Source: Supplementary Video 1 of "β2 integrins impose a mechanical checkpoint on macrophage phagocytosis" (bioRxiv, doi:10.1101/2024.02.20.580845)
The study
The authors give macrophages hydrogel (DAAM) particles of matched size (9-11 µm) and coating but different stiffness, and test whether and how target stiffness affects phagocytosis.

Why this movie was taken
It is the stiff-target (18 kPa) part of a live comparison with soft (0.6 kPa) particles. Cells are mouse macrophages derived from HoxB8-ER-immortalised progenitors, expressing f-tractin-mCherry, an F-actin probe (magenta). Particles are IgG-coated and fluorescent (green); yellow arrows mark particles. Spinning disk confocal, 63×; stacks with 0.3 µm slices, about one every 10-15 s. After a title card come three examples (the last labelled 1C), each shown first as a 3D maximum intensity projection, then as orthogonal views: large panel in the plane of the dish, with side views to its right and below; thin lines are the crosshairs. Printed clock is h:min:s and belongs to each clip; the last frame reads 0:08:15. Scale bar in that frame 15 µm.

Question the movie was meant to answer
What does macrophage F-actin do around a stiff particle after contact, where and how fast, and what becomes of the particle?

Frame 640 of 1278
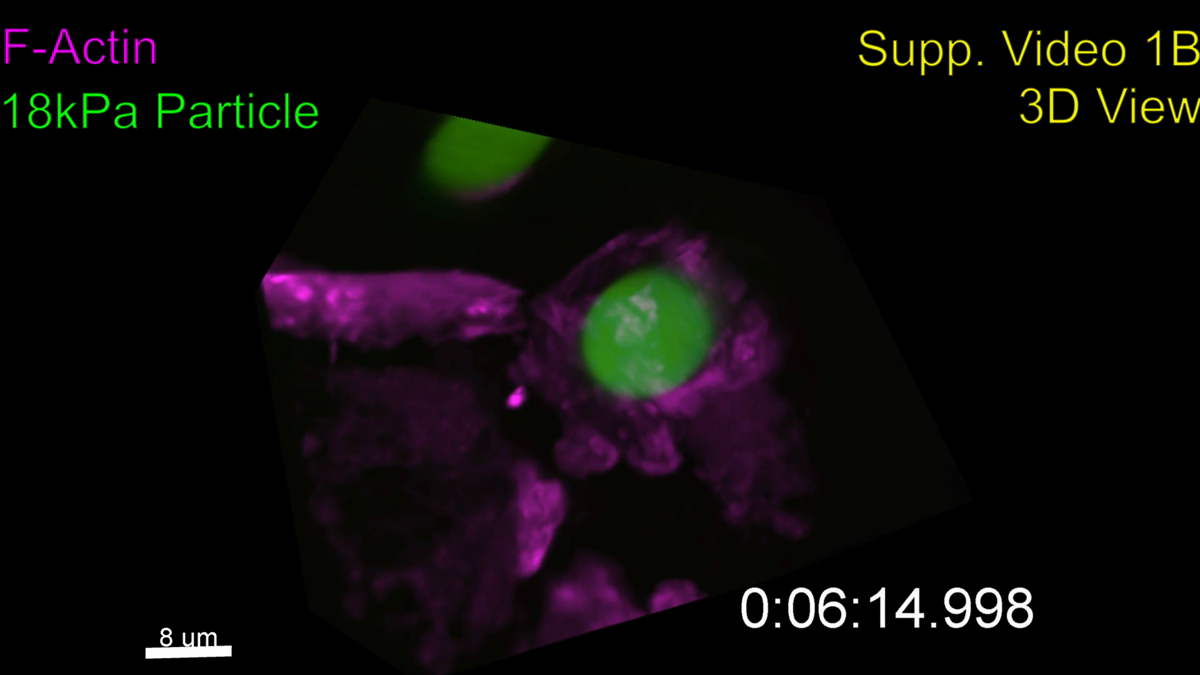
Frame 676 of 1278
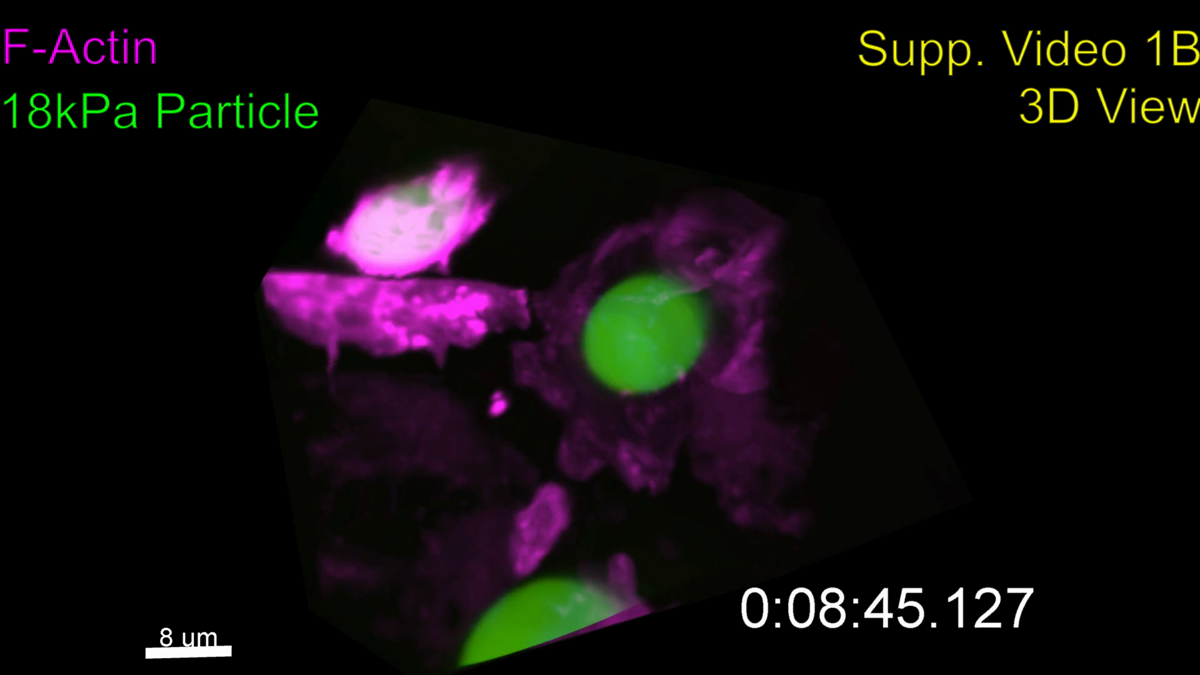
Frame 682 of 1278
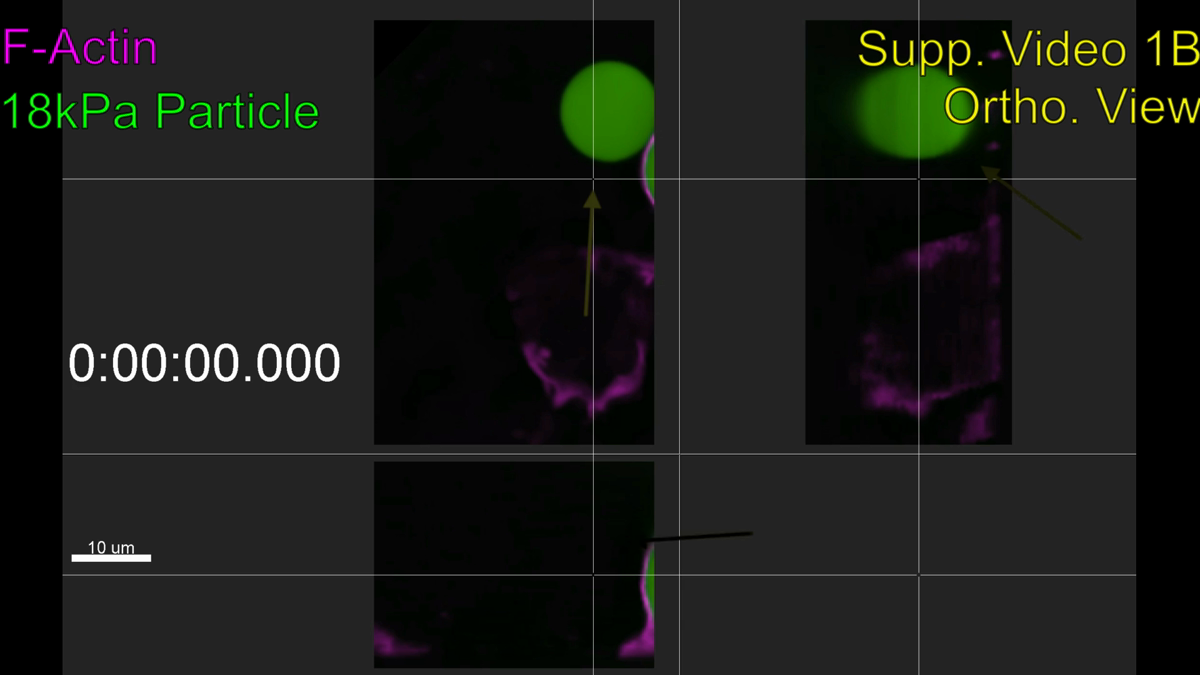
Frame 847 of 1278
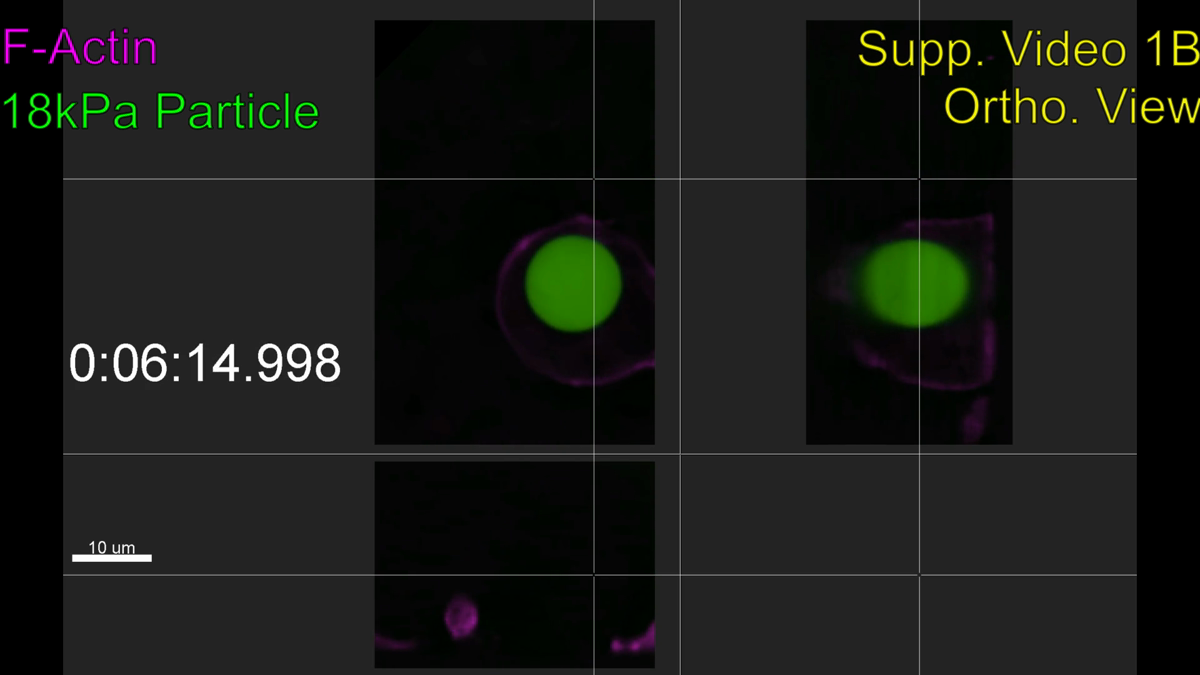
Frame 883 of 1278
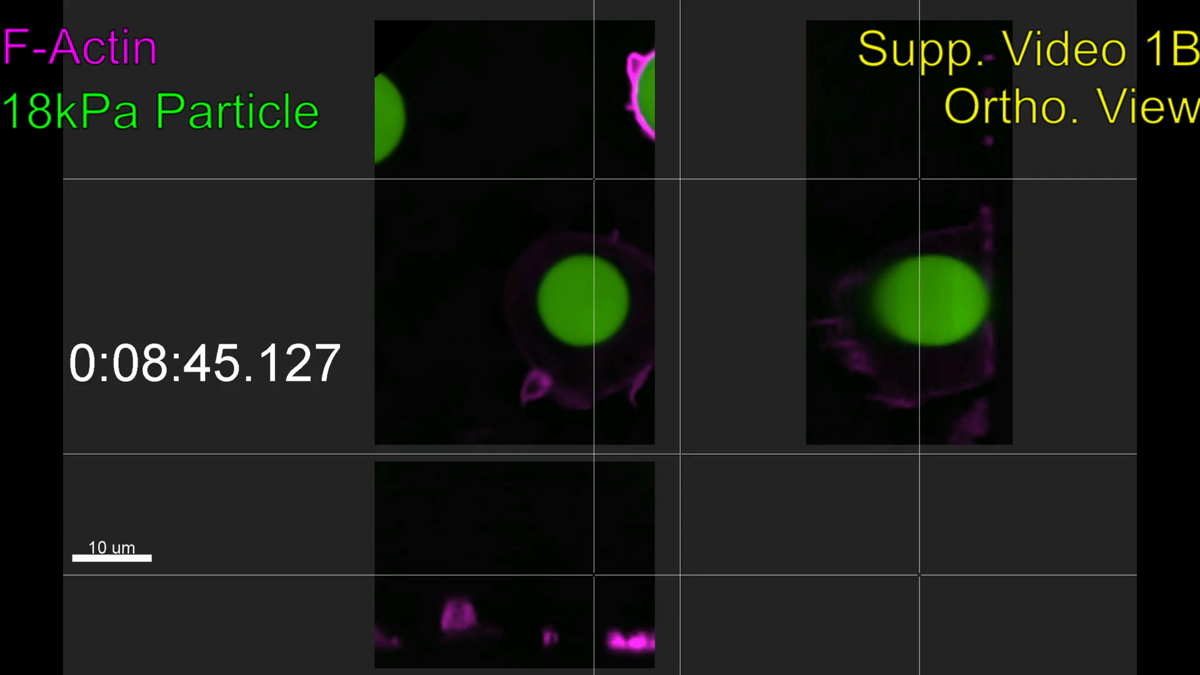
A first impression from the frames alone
The macrophage with the first F-actin ring on a contested target loses it to a later rival. Seen: the first cell's contact flares from 1:15 and is a small ring by 2:15, but the ring does not advance. The neighbour assembles its plate only at 2:15-2:30. Both cells' F-actin touches the sphere at 3:15-3:30, the neighbour caps the far pole by about 4:00-4:15, and the first contact vanishes as that front passes. Inference: engagement order does not decide ownership; rim advance, or how committed a cell is to other targets, may do so. The rival rim may also displace the first contact or mask its IgG.

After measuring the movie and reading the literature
A bead touched by two macrophages changes hands
In one recorded event, a macrophage that touched a stiff bead, with a small actin ring seen at a single time point, did not keep it and its neighbour swallowed it; why is untested, and two macrophages on one bead is already a known kind of event.

Untested first: both cells carry the same probe, the first is cut off by the field edge, and there is one event. So cause cannot be tested here, and membranes cannot be assigned to a cell when both meet at 3:15-3:45.

When two macrophages meet one bead, does the one that engages first keep it? In this event (1 of 3 clips here, 0 of 3 in the other movies) the cell showing a small ring did not.

The visible sequence is mostly right. In the 3D projection white signal flares over the bead from 1:15, looks like a small ring at one time point, 2:15, and is a spot or streak at 2:30-2:45. The dimmer neighbour builds a plate from 2:15, climbs the sides at 3:15-3:45, closes over the far pole at 4:00-4:30 and keeps the bead to the end.

How far the first cell engaged is less secure. A projection shows white wherever F-actin overlies a bead; in clip 1C a granular cell seen through a passing bead yields white spots with no cup. In the displayed cross-section a gap of 0.4-0.7 um separates first cell and bead at 1:00-2:00, and the cell also brightens away from the bead during the flare, to display saturation. But overlap appears at 2:15, rim signal stays raised to at least 2:45, and overlap is strongest at 3:15. A real touch is supported; a committed cup is not shown, nor excluded.

'First' is also unsettled. In section both cells' rim signals rise in the same frame, though the first cell's flare in projection is earlier. The neighbour seems by eye to abut the bead at 0:45-1:15, but no rim F-actin was measured there then.

One detail fits the reader's idea about commitment: at 0:00-0:45 the first cell has a wrapped particle at the field edge. That this cost it the bead is inference. Displacement by the rival rim remains possible (about 30%): the ring shrank before the rim came, yet the contact probably lasted until near its arrival.

The source paper uses the movie for fast uptake by single cells; the passages read and Figs 3 and S4 do not mention a second cell. The kind of event is known: PMC8585483 reports two macrophages engaging one DAAM particle, and target forfeit; PMC10820749 reports microglia commandeering corpses from Mueller glia. What is left is a single stiff-bead case in which the cell with the small ring lost. I rate ordinary uptake by the better placed cell likeliest, about 55%.

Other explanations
(1) True contest: a real small cup on cell 1, displaced by the later rim, about 30%. For: ring at 2:15; contact probably persists to 2:45; both cells on the bead 3:15-3:30; first-cell signal goes as the front passes. Against: ring shrinks at 2:30-2:45, before the rim arrives; no advance at any time.
(2) Mostly projection, about 15%. Cell 1 appears to lie between viewer and bead (inference from the clipped face). For: gap in section during the flare; clip 1C gives white spots on a bead from a cell seen through it. Against: overlap at 2:15 and 3:15, and a gap of 0.4-0.7 um in one slice is near the resolution limit.
(3) Neighbour touched first, quietly: compatible with any of the above. For: by-eye abutment at 0:45-1:15; contact-to-cup delays of minutes in Fig. 3C. Against: no rim F-actin from the neighbour then (3-5). Membrane is not labelled, so it cannot be settled.
Drift: registration in the 3D view was inconsistent, so bead motion is not used as evidence of pulling.

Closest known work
NEAREST: PMC8585483 (opened by passages; Vorselen 2021): 'incidents where two macrophages engaged one DAAMP target' (Video 6), citing Swanson 1999 for two macrophages squeezing one red cell, and forfeit by 'popping' (~24% of events at 1.4 kPa, ~1% at 6.5 kPa). Same: macrophages, IgG-coated DAAM particles, two cells on one target, loss of a target. Differs: softer targets, squeezing; order and winner not given in the passages read; its Video 6 not seen. Left as new: only that here, on one 18 kPa bead, the cell with the small ring was not the one that swallowed it.
PMC10820749 (opened by passages): Mueller glia form a cup first, microglia then commandeer the corpse; wrestling between Mueller cells. Same: first engager loses. Differs: zebrafish retina, other cell types, apoptotic cells.
PMC13117700 (opened by passages): one macrophage with several opsonized targets takes them one at a time, priority 'not determined solely by attachment duration'. Same: prior commitment matters. Differs: one cell with many targets.

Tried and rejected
Automated gap measurement for both cells gave 0.0 nearly everywhere, including for cells visibly apart; failed its own control, discarded. Consequence: the by-eye early abutment of the neighbour has no measurement behind it, and the a check rim signal goes against it. A check has no independent control beyond agreement with the images, and its XY 'right' gap can catch the neighbour. My first version said first-cell contact was absent at 2:30-3:00; the down-right rim values in a check do not support that, and it is withdrawn. Bead displacement (about 4.9 um away from the neighbour at 0:45-1:45) fits pulling by cell 1 but drift was not excluded. Searches in checks gave nothing close.

